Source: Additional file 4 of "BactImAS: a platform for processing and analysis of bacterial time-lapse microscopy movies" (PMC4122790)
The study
The authors present semi-automated software for segmenting, tracking and measuring single bacteria in time-lapse movies, and try it on Mycobacterium smegmatis cells carrying a reporter for the gene icl.

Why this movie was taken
It is the green fluorescence channel of one of the test movies. Live cells of the ICL reporter strain are held in a custom microfluidic device under flowing medium. GFP (shown in grey, brighter means more signal) serves as a proxy for icl expression. The strain also carries constitutive DsRed2; that channel and phase contrast are in separate files. Single panel, one frame every 10 min, 220 frames; the printed clock runs from 00:00 to 36:30 h. The medium contains glucose for about the first 29 h, then acetate; the last frame is labelled "Acetate". No scale bar is visible; the original pixel size was 0.129 µm, but whether this file keeps that scale is unsure.

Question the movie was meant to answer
How does the green signal in individual cells behave over time under the two carbon sources, and how alike are the cells?

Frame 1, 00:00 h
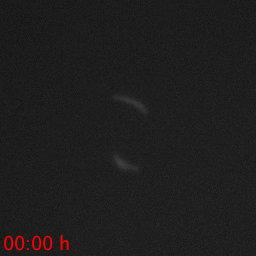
Two *Mycobacterium smegmatis* founders lie well apart under flowing glucose medium, and their icl reporter is close to off: each curved rod carries GFP only slightly above background. That fits the metabolism. icl encodes isocitrate lyase, which splits isocitrate into succinate and glyoxylate. This opens the glyoxylate shunt, which skips the two CO2-releasing steps of the TCA cycle, so that a cell fed only two-carbon units can still build sugars and amino acids. On glucose, glycolysis supplies those precursors and the shunt is little needed; on acetate it becomes essential.

The faint signal could be basal transcription, GFP carried over from preculture, or partly autofluorescence; one frame cannot separate these. The lower founder is a little brighter and broader around its bend, which may be a real difference in expression, or a thicker, tilted or dividing cell.

In other work, mycobacteria elongate at their poles and divide every few hours, often into unequal sisters. GFP per cell therefore reflects synthesis minus dilution by growth and any degradation. The experiment will follow the two lineages through about 29 h of glucose, then acetate, asking whether cells raise icl expression and whether relatives do so alike.

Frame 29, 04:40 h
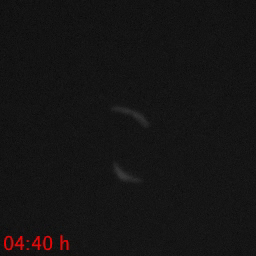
Both founders are still in a lag: over 4 h 40 min in glucose they hardly grow and do not visibly divide. Each rod is at most about a tenth longer and keeps its original curve, and that small gain is uncertain because focus varies and blurs the cell ends. In other work, *M. smegmatis* in rich glucose medium doubles in roughly three hours, so these cells are probably still adjusting to the device, or recovering from preculture and loading.

The icl reporter stays low and steady. The background darkens, but GFP above it shows no clear rise or fall in either cell. With so little growth, stable GFP would hardly be diluted, so carry-over from preculture and weak ongoing synthesis both remain possible.

The lower founder's bend stays brighter and no dark gap splits it, which makes imminent division a weaker explanation; greater local thickness or a lasting difference in GFP content still fits. The two cells' shared displacement is field drift, not motility.

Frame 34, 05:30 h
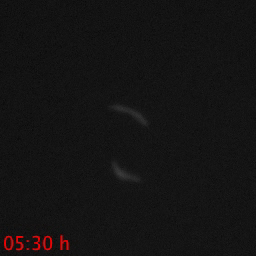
Both founders remain in their slow phase: over these 50 minutes neither visibly divides, and the icl reporter stays at the same low level. Each rod may be a few percent longer, but the ends sharpen and blur by about that much between neighbouring frames, so growth is not established. A cell doubling in three hours would lengthen by roughly a fifth in this time, so both are probably still elongating well below that rate.

GFP shows no sustained rise or fall, as expected if glucose keeps demand for the glyoxylate shunt low. Slow growth would also preserve any GFP inherited from preculture, so a steady signal does not prove ongoing transcription.

The lower founder looks slimmer when in sharper focus, so defocus explains part of its broad bend. The bend stays somewhat brighter, though, leaving local thickness, tilt or higher GFP content possible. A septum could still be present, since GFP need not show a gap until the daughters' cytoplasms separate.

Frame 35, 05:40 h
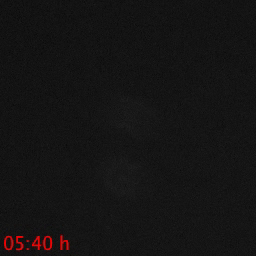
Both founders have almost certainly kept their GFP. The focal plane has slipped, spreading each rod's signal into a wide, faint disc still centred close to where the cell lay, so this frame says nothing about icl expression, length or division.

The biology argues against real loss. At the slow growth seen so far, ten minutes could dilute a stable GFP by only a few percent, and even a rapidly degraded variant would dim within a rod-shaped outline rather than spread several cell widths beyond it. Lysis could release GFP, but flowing medium should carry the freed protein away instead of leaving a halo around each cell, and two separated cells would have to burst within the same ten minutes. Detachment from the surface is less easily excluded, although both cells keeping their places makes a shared focus shift more likely. A refocused frame with both rods at their former brightness would confirm this.

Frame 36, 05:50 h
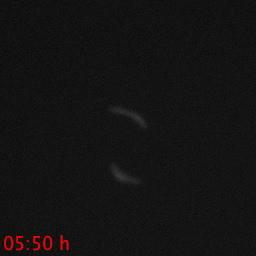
Both founders kept their cytoplasm and their icl reporter through the blurred interval: each returns as a single curved rod, faintly filled with GFP, in its former place. This confirms the focus slip and counts against lysis, because a burst cell could not reseal, and new GFP would have to be made and folded into its fluorescent form to restore the signal within ten minutes. Detachment is also now unlikely, since flow would have carried off or turned a loose cell.

The reporter is still low, so nothing suggests that icl was switched on or off in glucose. Neither rod shows a gap or a separated daughter, and any growth is too small to measure across this break.

The lower founder's bend is again broader and brighter than its ends. It also looks softer than the upper founder, so tilt or local thickness remains as plausible as a real difference in GFP content.

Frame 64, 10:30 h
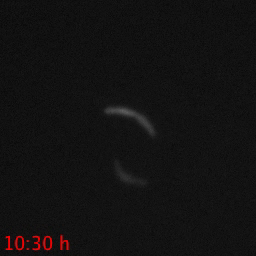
The two founders have diverged while sharing the same glucose medium: the upper cell has raised its icl reporter, while the lower remains dim. From about 07:00 the upper rod brightens steadily, reaching a little over twice its former GFP signal above background; because it also lengthens, its total GFP roughly triples. Shared focus or illumination cannot explain this, because the lower cell does not brighten. The upper cell lengthens by about 30%, so GFP synthesis must outpace dilution. The cause is unclear: noisy promoter activity or a different metabolic state is possible, and glucose evidently does not silence icl uniformly.

The upper cell's growth implies a doubling time near 12 hours averaged over the interval, still slow but quickening. The lower cell elongates too, by very roughly a fifth, so the founders differ more in icl expression than in growth. Its total GFP stays about constant, and its slight dimming fits mild dilution plus defocus at the end.

One half of the upper rod becomes brighter than the other. Free GFP should mix within seconds, so a septum probably already separates two cytoplasms; the companion phase-contrast segmentation likewise outlines two cells from about 09:40. Tilt or thickness could contribute, and no clear gap is visible in GFP.

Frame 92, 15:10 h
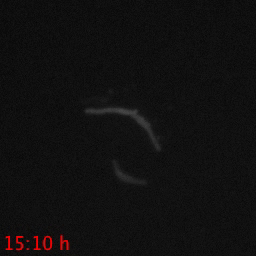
The upper founder has divided, and its lineage now grows much faster while the lower founder nearly stops. The upper lineage's combined length rises by about 60%, a doubling time near 6-7 hours, with both outer ends advancing. From about 13:40 a step forms where its brighter and dimmer halves met, and by 15:10 one cell end juts past its neighbour. This supports the earlier septum reading: growing daughters are probably pushing past each other at their new poles. A second, smaller shoulder farther along is probably another division site, because the companion phase-contrast segmentation outlines four cells by 15:10.

The icl reporter gradually dims in this lineage but not in the lower cell, so shared illumination is an unlikely cause. The lineage's total GFP stays nearly constant while its length grows, so growth is diluting a store made during the earlier rise, and that rise need not mean lasting induction.

The lower rod lengthens only a few percent and keeps its GFP. In the companion DsRed2 channel it brightens by about half meanwhile, so it is alive and making protein while almost not growing. Faint patches beside the upper lineage become visible as the background darkens. In phase contrast they are round specks and a pale rod-like remnant present from the start, which favours debris over newly arrived cells.

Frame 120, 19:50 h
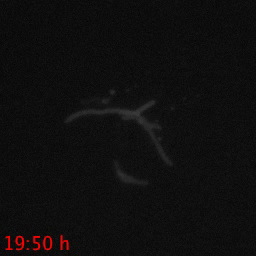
The upper lineage is becoming a small branching colony, and division has left cells growing past one another. Its combined length rises by very roughly 75%, a doubling time near 6 hours, so growth continues at about the earlier pace. At the first division site, one daughter's new pole extends outward as a steadily lengthening arm, while a shorter stub, probably the sister's new pole, grows back the other way. Gradual sliding of neighbouring new poles fits better than sudden V-snapping, known from other mycobacterial work. The second shoulder has also become a projecting tip, making another division likely; companion phase-contrast segmentation outlines about five cells by now. True branching is less likely but cannot be excluded in GFP alone.

The icl reporter fades by about a quarter to a third throughout this lineage, approaching the lower founder's level. The non-growing lower cell stays nearly constant, so dilution explains the fading better than bleaching. The lineage's total green signal rises by about a third while its length grows by three quarters, so modest synthesis, or the cells' own autofluorescence, continues but falls short of growth. The earlier rise therefore looks like a transient pulse.

The faint neighbouring patches persist without elongating, favouring debris or inactive cells.

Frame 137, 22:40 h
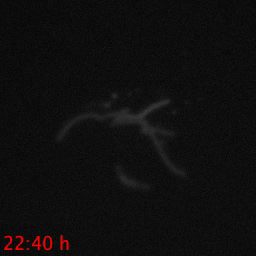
The upper lineage keeps multiplying on glucose, and further divisions have joined the earlier ones. Its summed length grows by very roughly 40-50%, a doubling time near 5 hours, similar to or slightly faster than before. The outer poles advance and the side arms lengthen steadily, so probably both old and new poles are growing. From about 20:50-21:40 a new tip emerges beside the central cluster, opposite the lengthening stub. Sister poles sliding past each other would explain it; companion phase-contrast segmentation now outlines about eight or nine cells. The outer arms bend more and one gains a kink, perhaps because growth pushes against surface adhesion, or because the kink marks a septum.

The icl reporter stays low and fades slightly in the outer arms, as continued dilution predicts. One side arm ends a little brighter, but focus varies. The bright central region is mainly cells lying side by side whose blurred signals add together, so neither shows renewed induction. The lower founder still does not grow; its slight dimming comes with softer focus.

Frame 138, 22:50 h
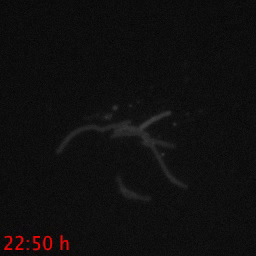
The upper lineage has not visibly started a new phase in these ten minutes: at a 5-6 hour doubling time its cells should lengthen by only about 2%, too little to measure here. Both lineages and the neighbouring specks shift together, so this is field displacement, not cell movement.

Sharper focus does clarify how the colony is built. The outer cell on the stub side runs through its kink into the recently emerged tip, while a neighbour lies alongside and ends in the stub pointing the other way. Such an antiparallel overlap supports sister poles sliding past each other after division rather than true branching, though GFP alone cannot outline every cell.

The icl reporter remains low on glucose. The side arm noted earlier is still slightly brighter than the outer arms in this better focus, so its cell may hold a little more GFP, but thickness could contribute. The lower founder neither grows nor induces. The adjacent faint patches sharpen into dots, favouring debris over dim rods; another dot beside an outer arm may have drifted in or come into focus.

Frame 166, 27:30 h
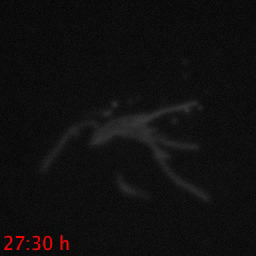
The upper lineage is still growing and dividing on glucose, and its centre is packing into a bundle of side-by-side cells. The outer poles and both side arms advance steadily, while the former stub extends backward as part of a thickening tip. Daughters confined between longer, bending neighbours probably slide alongside one another and pack together. Close packing and blur now hide cell boundaries in GFP, so summed length no longer gives a trustworthy doubling time; companion phase-contrast segmentation outlines roughly 20 cells, twice the number near 23 h.

Small side projections appear on both outer arms, clearest from about 26:00-26:40. They suggest that the outer cells have divided and their new poles are beginning to slip past each other. The one on the lower outer arm sits where a debris dot lay, so trapped debris may contribute.

The icl reporter stays low. The companion DsRed2 signal resolves the bundle into mostly single rods, little brighter than the free arms, so its GFP glow comes mainly from close neighbours rather than deep stacking. Defocus broadens it further in the final frame, so it is not evidence of induction. The upper side arm remains the brightest arm, a modest difference between relatives. The lower founder still neither grows nor induces.

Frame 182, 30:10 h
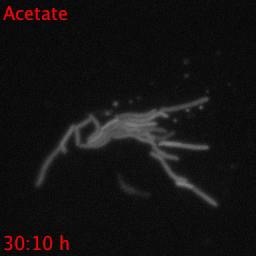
The growing lineage has switched on its icl reporter in response to acetate. Now lacking glucose, these cells need isocitrate lyase to keep acetate carbon from being lost as CO2. GFP is still low at 28:50, when the acetate label is already present, rises faintly by 29:20 and clearly by 29:40, reaching roughly two to three times its former level above background by 30:10. Medium exchange, transcription and GFP maturation probably account for the lag. The cells were already in sharp focus while dim, and the lower founder does not brighten, so neither focus nor illumination explains the rise. That founder may be dead or too inactive to respond.

Nearly all resolvable relatives respond, but unevenly, and their rank on glucose does not carry over. The upper side arm was the brightest arm through most of the glucose phase, yet its distal part gains only about 60% and now lags. The lower side arm was dimmer until about 27:30, drew level with it before the acetate label appeared, and is now among the brightest. On the lower outer arm a short cell leads the response. Its GFP roughly doubles by 29:40, but its constitutive DsRed2, in the companion channel, hardly changes, so early induction rather than overlap makes it bright.

Most outer tips still advance after the switch, and new poles lengthen, one closing a loop with the bundle. The upper side arm's tip, which had been advancing steadily on glucose, stops at about 29:30. The neighbouring dots do not induce, supporting debris.

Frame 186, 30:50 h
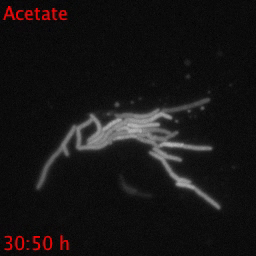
The growing lineage is still raising its icl reporter on acetate, and its cells now differ more clearly. Most resolvable cells hold about 40% more GFP than 40 minutes ago; the two end frames are about equally sharp, so transcription and GFP maturation are probably outpacing dilution. The distal cell of the upper side arm, now the upper outer arm, has stalled at about 1.7 times its glucose level, and its tip does not advance beyond field drift. Its DsRed2 keeps accumulating in the companion channel, so it is alive and making protein; it has responded weakly rather than shut down. The lower founder still does not respond.

The lower side arm now has a brighter inner half and a dimmer outer half with an abrupt step. As free GFP would mix quickly, these are probably two separated sister cytoplasms, though overlap could contribute. The bright shoulder on the lower outer arm resolves into two side-by-side poles, supporting division there. Several short new poles and the lower outer tip still extend slightly, so growth has not stopped on acetate. The brightest central block is much brighter than its neighbours in GFP but only slightly so in DsRed2, which favours strong inducers over overlapping cells.

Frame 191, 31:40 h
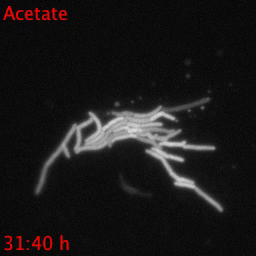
The growing lineage is still building up its icl reporter on acetate while it elongates and divides, so induction accompanies growth rather than arrest. Focus is lost from about 31:10 to 31:30; once it returns, most cells hold clearly more GFP than at 30:50, whereas the lower founder and debris dots do not brighten. GFP synthesis must therefore outpace dilution in the responding cells.

A small new pole now juts from the abrupt brightness step in the lower side arm, strongly supporting the earlier reading of two separated sisters. The paired poles on the lower outer arm slide farther past each other, and short tips emerge at the bundle's lower edge and at the loop's corner, probably from other divisions. The far outer arm, opposite the side arms, lengthens by very roughly 8% and bends more sharply, perhaps at a septum.

The dim distal cell of the upper outer arm neither grows nor adds GFP to its early modest gain, while its brighter neighbour's tip advances beside it. Its DsRed2 still rises in the companion channel, so protein synthesis continues; a weak icl response combined with growth arrest fits better than death or general inactivity.

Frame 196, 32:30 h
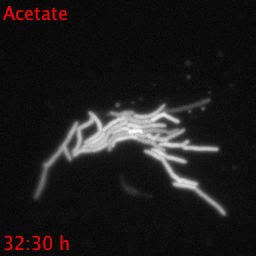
The responding lineage keeps adapting to acetate while it grows: GFP still rises in most cells, so icl reporter output continues to outpace dilution, though the gain is smaller than in the first hour of induction. Focus softens until about 32:00, but the sharper frames on either side show the rise, and the lower founder stays dim.

The sharp bend in the far outer arm was probably a division site. From 32:10 a small pole juts from it, and the distal segment ends up dimmer than the proximal one, suggesting sisters with unequal GFP, although softer focus at that tip contributes. At the bundle's upper edge a break also opens in what looked like one rod, with the ends slipping past each other, probably another separation.

The paired poles on the lower outer arm slide farther apart, and most free tips advance well beyond field drift. The dim distal cell of the upper outer arm neither grows nor brightens in GFP, but its DsRed2 keeps accumulating in the companion channel. Without growth to dilute it, its flat GFP means almost no new reporter is being made, so icl is held low in a cell that still makes other protein. The brightest central block intensifies in GFP while staying only slightly brighter than its neighbours in DsRed2, again favouring strong inducers over overlap.

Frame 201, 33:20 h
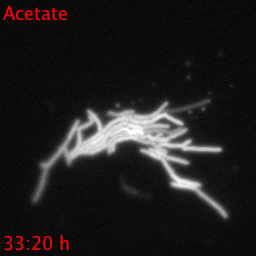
The responding lineage sustains growth on acetate while its GFP rises only modestly, so icl reporter synthesis still at least keeps pace with dilution. Despite a focus lapse around 32:50-33:00, the sharp frame at 33:10 shows a slight gain in many cells; the brightest central block is near the display limit and can no longer be compared. The slower rise could mark an approach to steady state, where production balances dilution, but remains provisional.

Resolvable cells beyond the paired poles and in the lower side arm lengthen by very roughly 10% in 50 minutes, implying a doubling time near 5-7 hours, similar to the glucose pace. The small pole at the far arm's bend extends, strengthening the division reading, and the paired poles slide farther past each other. At the bundle's lower edge, the stub lengthens and broadens, probably two poles side by side, while a gap beside the loop closes as neighbours converge.

The dim distal cell still does not grow or add to its early modest GFP gain, and the lower founder neither grows nor induces.

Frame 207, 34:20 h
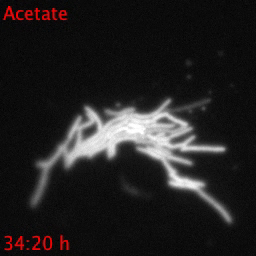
The responding lineage keeps growing and dividing on acetate while its icl reporter levels off. In frames of similar focus, most resolvable cells hold about the same GFP as an hour ago. Because they are still elongating, an unchanged level requires continued synthesis to offset dilution, which strengthens the steady-state reading. The brightest cells near the display limit cannot be judged.

The outer half of the lower side arm lengthens by very roughly 10%, so the doubling time probably remains several hours. A fresh notch and small projecting shoulder appear in the lower outer arm, just before the paired poles, from about 33:50; sisters there have probably separated and begun to slip past each other. Sharp focus at that time also resolves the stub at the bundle's lower edge into two side-by-side poles, confirming the earlier guess. The pole at the far arm's bend extends further, and two tips beside the upper outer arm converge.

The dim distal cell keeps its modest GFP gain without growing, and the lower founder neither grows nor induces, so the sharp differences among relatives persist.

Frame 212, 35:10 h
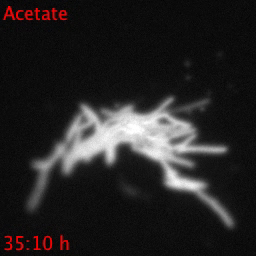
The responding lineage keeps growing on acetate with its icl reporter near a plateau: at similar focus, GFP in resolvable cells at 35:00 is about what it was at 34:20, so synthesis still offsets dilution.

A brief sharp view at 34:40 separates most of the bundle into rods lying side by side, each with its own GFP level. Much of the bundle is a single packed layer, its glow raised by blur from neighbours. Dimmer rods lie beside bright ones, so relatives differ within the bundle as well as at its edges. The brightest central block remains near the display limit even here, making strong inducers likelier, though local overlap is possible.

The poles at the bundle's lower edge and most outer tips advance beyond drift, although the final defocus exaggerates this. The tips near the loop converge further as growth crowds them together. The dim distal cell does not lengthen; its GFP may begin to edge up in the last two frames, but defocus makes that uncertain. The lower founder neither lengthens nor induces.

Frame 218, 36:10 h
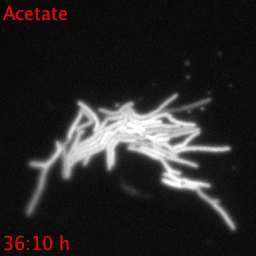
The responding lineage keeps growing and dividing on acetate while its icl reporter holds near the plateau. In views of similar sharpness, most resolvable cells show no sustained GFP change, yet most free tips still advance, so synthesis must still offset dilution. The lower-edge poles and the bright tip beside the dim distal cell advance most clearly, even though blur at 35:10 had exaggerated their starting length.

The exception is the dim distal stretch of the upper arm. After more than four hours near one modest level, its outer half gains about a third in GFP from 35:20, while the inner half changes little. The step between them suggests two separated sisters, of which the outer is only now raising icl further. Relatives on the same medium can therefore respond hours apart. The lower founder still neither grows nor induces.

A small shoulder now juts from the cell beyond the paired poles on the lower outer arm, from about 35:20, and persists whenever focus is sharp. Sisters have probably separated there and begun to slide past each other. The paired poles themselves resolve into several short, very bright rods lying antiparallel, the likely product of repeated divisions. Dark lines at 35:50 split the brightest central block into separate short rods. This favours closely related strong inducers over overlap, perhaps because sisters inherit similar GFP, though the display limit hides their true levels. Dimmer rods remain alongside them.

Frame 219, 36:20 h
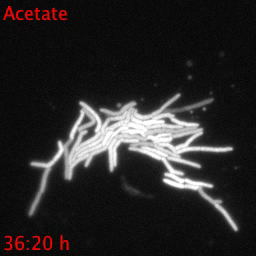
Most of the responding lineage has not measurably changed in ten minutes: at its recent pace each rod should lengthen by only about 2%, and sharper focus, not new icl expression, accounts for most of the apparent brightening.

That focus shows how differently relatives express the reporter while sharing acetate. Dark lines separate most of the bundle into single rods packed side by side, so overlap is at most local. Beside the loop, a bright rod meets a much dimmer one at an abrupt step, as expected of separate cytoplasms. The far arm's distal segment also stays dimmer than its proximal neighbour, so defocus does not explain that difference; unequal synthesis, inheritance or dilution could.

In the weakly induced upper arm, the outer half is now clearly brighter than the inner half across a sharp step, which supports two sisters of which only the outer is markedly raising icl. The shoulder beyond the paired poles resolves into a short free pole beside a cell junction, strengthening the division reading. Both thick lower projections resolve into paired poles, one pair with unequal reach, consistent with neighbours growing alongside each other. The lower founder remains uninduced.

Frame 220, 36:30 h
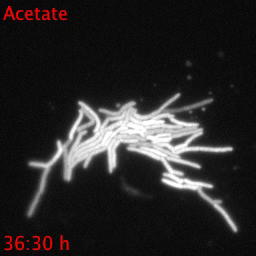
The responding lineage ends the movie still growing slowly on acetate, with its icl reporter induced. After allowing for field drift, many free poles, including those at the lower edge and the small pole at the far arm's bend, sit slightly farther out. This fits the few percent of growth expected in ten minutes, though softer focus widens the tips and no new division is visible. Resolvable cells hold their GFP, so the plateau persists within what this view can measure.

Bright rods still touch dimmer relatives under the same medium, so shared acetate does not impose one expression level. Differences in promoter activity, inheritance or dilution could all contribute, and the display limit hides how far the brightest cells diverge. The outer cell of the dim upper arm, though only about half as bright as the free side arm, now holds nearly three times its glucose-phase GFP and has edged its tip slightly outward in the last half hour, so it is induced late and weakly rather than inactive. The lower founder stays faint and stalled, so whether it is dormant or dead remains open. Across the movie, induction on acetate occurred only in the lineage that was already growing.

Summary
Isocitrate lyase opens the glyoxylate shunt, which cells need to build biomass from acetate but much less on glucose. Two dim founders started in glucose and grew only about a tenth in the first 5-6 h. From about 07:00 the upper founder more than doubled its GFP level while its elongation gradually quickened. Its two halves differed in GFP by 10:30, probably already separate cells, and their poles slipped apart from about 13:40. The signal then faded, mainly by dilution, while its descendants grew with a doubling time of roughly 5-7 h. Sister poles slid past each other, making side arms and, by 27:30, a bundle of rods packed side by side. The lower founder lengthened by nearly half over about 12 h, then stalled; its total GFP hardly changed all movie.

The acetate label was present by 28:50. GFP rose faintly by 29:20 and clearly by 29:40, climbed steeply until about 31:40, slowed, and neared a plateau by about 34:00 in most cells below the display limit. Growth and division continued to 36:30 with a doubling time of roughly 6-7 h, so maintaining the plateau required continued GFP synthesis. The lower founder never induced.

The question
The movie answers this partly. On glucose, signal was low but not fixed: the upper founder pulsed while the lower did not (10:30), and the growing lineage then faded to a low level (27:30). On acetate, nearly every resolvable cell in that lineage rose far above its glucose level (29:20-33:20), then mostly held steady. The first rise was broadly shared in time; level was not. Rank on glucose did not predict the response: the upper side arm, brightest through most of the glucose phase, became the weakest responder. At 36:30 bright rods touch dimmer relatives, and the lower founder is faint. The brightest cells are only slightly brighter in constitutive DsRed2, so overlap does not explain them. Display saturation, focus shifts and crowding prevent a full measurement of heterogeneity. With one growing lineage and no constant-glucose control, the acetate link rests on timing and known metabolism.

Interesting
First, the upper founder's GFP pulse (07:00-10:00) came while growth was still slow but quickening, and its fastest growth followed. It may mark metabolic restart or promoter noise. The pulse is clear; its link to growth is uncertain, since the lower founder also elongated without one. The lower founder's DsRed2 roughly tripled between about 8 and 20 h, so it was alive then although nearly stalled. Many founders, with GFP normalised to DsRed2, would test the link.

Second, the distal upper arm stopped elongating at about 29:30 and held only about 1.7 times its glucose GFP for over four hours, while its DsRed2 about doubled. Low icl there was therefore not death or a general halt in protein synthesis. From about 35:20 its outer half, probably one of two sisters, rose to nearly three times its glucose level and its tip edged forward, like a late adapter to acetate. I am fairly sure of the delayed, weak induction, less sure of the cause. Uneven activity of known icl regulators such as PrpR and GlnR [PMC7886694], or slow metabolic adaptation, could contribute. Longer filming, and a return to glucose, could separate them.

Third, short, very bright rods cluster in the bundle and on the lower arm at 36:30. The lower-arm cluster arose where a short cell had been among the first to induce (29:40). Sisters may inherit similar expression, and strong inducers may divide at shorter lengths; in other work *M. smegmatis* is born somewhat shorter on acetate than on glycerol [PMC5506092]. Clustering is moderately secure; the length link is tentative. Septum labelling, unsaturated imaging and lineage tracking would test both.

